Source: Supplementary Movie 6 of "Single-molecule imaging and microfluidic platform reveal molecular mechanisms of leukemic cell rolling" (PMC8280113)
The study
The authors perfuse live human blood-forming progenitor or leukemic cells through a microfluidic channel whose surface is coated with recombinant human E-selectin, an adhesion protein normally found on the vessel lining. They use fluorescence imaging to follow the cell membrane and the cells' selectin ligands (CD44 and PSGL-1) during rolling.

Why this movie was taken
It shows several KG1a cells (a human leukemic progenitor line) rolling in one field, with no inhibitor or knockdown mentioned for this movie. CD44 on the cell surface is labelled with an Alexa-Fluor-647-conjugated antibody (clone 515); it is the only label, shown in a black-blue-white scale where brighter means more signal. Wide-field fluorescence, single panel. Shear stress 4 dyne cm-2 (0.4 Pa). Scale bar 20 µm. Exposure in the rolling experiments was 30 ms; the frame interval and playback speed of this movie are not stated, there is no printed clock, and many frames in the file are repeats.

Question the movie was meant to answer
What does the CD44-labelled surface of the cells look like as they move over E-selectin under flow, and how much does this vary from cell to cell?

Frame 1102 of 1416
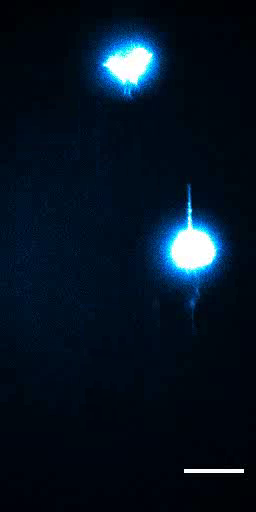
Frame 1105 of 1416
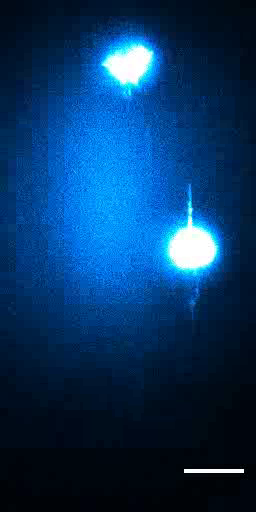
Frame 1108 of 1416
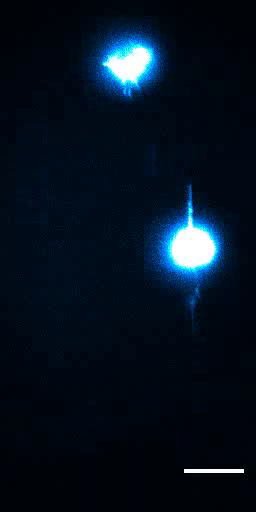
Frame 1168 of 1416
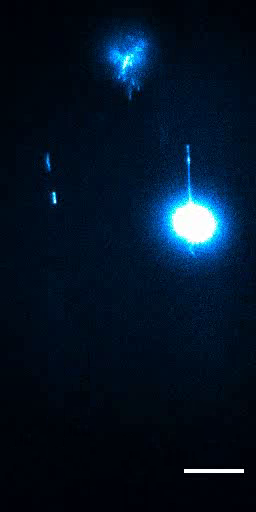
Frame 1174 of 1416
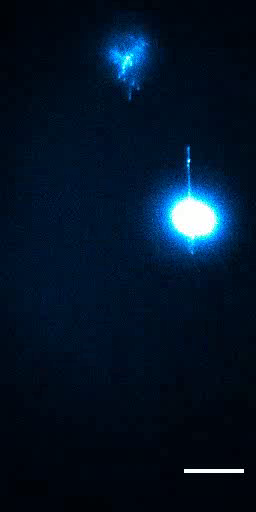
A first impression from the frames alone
A forward strand bound downstream may have become the cell's own later rear tethers. From 1088 to 1108 the forward strand has a nearly fixed tip and a nearly fixed CD44-bright bead, although the body approaches. After the cell rolls over this area, a rear tether with a bright tip (1249-1351) is anchored at almost the bead's former axial position. The next rear tether (1370-1411) is anchored about 2 µm from the strand's former tip, and both lie about 1 µm to one side. These are by-eye estimates from the contact sheets. Slings that later bear load are known in neutrophils on P-selectin. Here a CD44-bearing strand may lay down two anchors ahead of a progenitor-like cell on E-selectin. Chance is a real alternative, because every rear tip falls on the same narrow track and the cell's glare hides the transition.

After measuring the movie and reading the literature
Forward strand becoming rear tethers is not shown
In one rolling leukemic cell a thin forward strand stayed at a fixed place and two later trailing tethers were anchored within about 1.5 µm of it, but the passage under the cell is hidden and the match is not clearly rarer than chance, so reuse of the strand is not shown.

The test that would decide this, following the strand beneath the cell or releasing it, cannot be run on this saturated movie. What follows concerns one strand on one cell.

A rolling blood cell drags membrane tethers behind it. When one lets go it can flip to the front as a "sling". The question was whether one such strand, bound ahead of a KG1a cell, was rolled over and reused as its next two rear tethers.

The positions are correct. From frame 1075 to 1147 the forward tip stays at y 184-188 while the cell advances about 9 µm, with a main bead near y 210 in 1087-1111. Compression does not freeze it. Later, rear tethers are anchored at y 210 drifting to 204, and at 187-191, both about 1 µm to one side. The second line is visible while the first holds, which fits a doubly anchored strand.

The link is not established. An event was left out: a rear tether disappears at 1138-1141, and by 1150 a longer second strand lies on the same track and retracts until about 1237. The first strand's extra brightness at its tip fades by about 1171-1180, before the bright cell front arrives. That suggests withdrawal, release or defocus, but glare and the colour scale limit certainty.

The statistics are mixed. Shifting the strand along this cell's anchors gives an equally good tip-and-bead match in 7% of placements, or 28% if any bead counts. Tips of 3 of 5 other strands end within 1 µm of a later anchor, but 2 of 5 miss by over 3 µm, and neither of the two with a tracked bead matches at both points. Held forward ends match later rear ends in 14 of 37 episodes, as chance predicts; retracting ends do so in 8 of 10, p=0.03, but those episodes are not independent and include this strand. The tracker also picks up halo edges, so its null is weak.

I therefore favour ordinary turnover: tethers break, become slings that hold or retract, and new contacts form under the cell. New contacts and the flip itself were not seen. The source paper reports tether-to-sling conversion, anchoring points, and stable and retracting slings; its Supplementary Figures 16 and 19 were not opened. Reattachment and reloading of slings is described for neutrophils. Reuse in this cell remains possible, at about 14%. Unsaturated or TIRF imaging would settle it.

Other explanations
A) S1 was bound ahead, rolled over and supplied both anchors (about 15%). For: fixed tip, 1-1.5 µm agreement, coexisting anchors, 7.4% shift result, known in neutrophils. Against: null held-end test, fading of S1, S2 in between, 1 µm side offset, about 100 hidden frames. B) Another strand (S2 or unseen) supplied an anchor (about 6%). For: excess in the retracting class. Against: those 10 episodes are not independent (four belong to one earlier strand, and one is S1 itself, classed as retracting because its tip reading shifted 3.5 px), and nine comparisons were made. C) Shared sticky spots in the coating without continuity (about 3%); not separable here. D) Codec artefact making S1 look fixed (about 1%): blocks update.

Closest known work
PMC8230032 (opened by passages), the nearest: slings in neutrophils swing to the front, reattach to the substrate and become load-bearing again as the cell rolls. Same mechanism as proposed; differs in cell type and evidence. PMC4928115 (opened by passages): neutrophils on P-selectin; slings from broken tethers hang, then land on the substrate; no conversion to a rear tether in the passages read. PMC8280113 (source): same cells, tether-to-sling step only in passages read. Left as new, if it were true: only the cell type and selectin (KG1a on E-selectin) and two anchors from one strand, neither shown here.

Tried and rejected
Frozen codec blocks as the cause of the fixed tip: rejected. First automatic end-tracker (2 of 14 matched, null 0.43) discarded because it missed the visible bright tip at y 210. The second recovers that anchor (as 209-213) and the one at 189, but also takes halo edges as short forward ends, diluting the held class, so its null result is weak evidence. By-eye tip matches in Movie 1 looked encouraging; Movie 1 was not tested separately. My earlier statement that retracting strands match equally well is narrowed: true of 3 of 5 tips, not of joint tip-and-bead matches (0 of 2). A search for a dedicated sling paper did not return one.

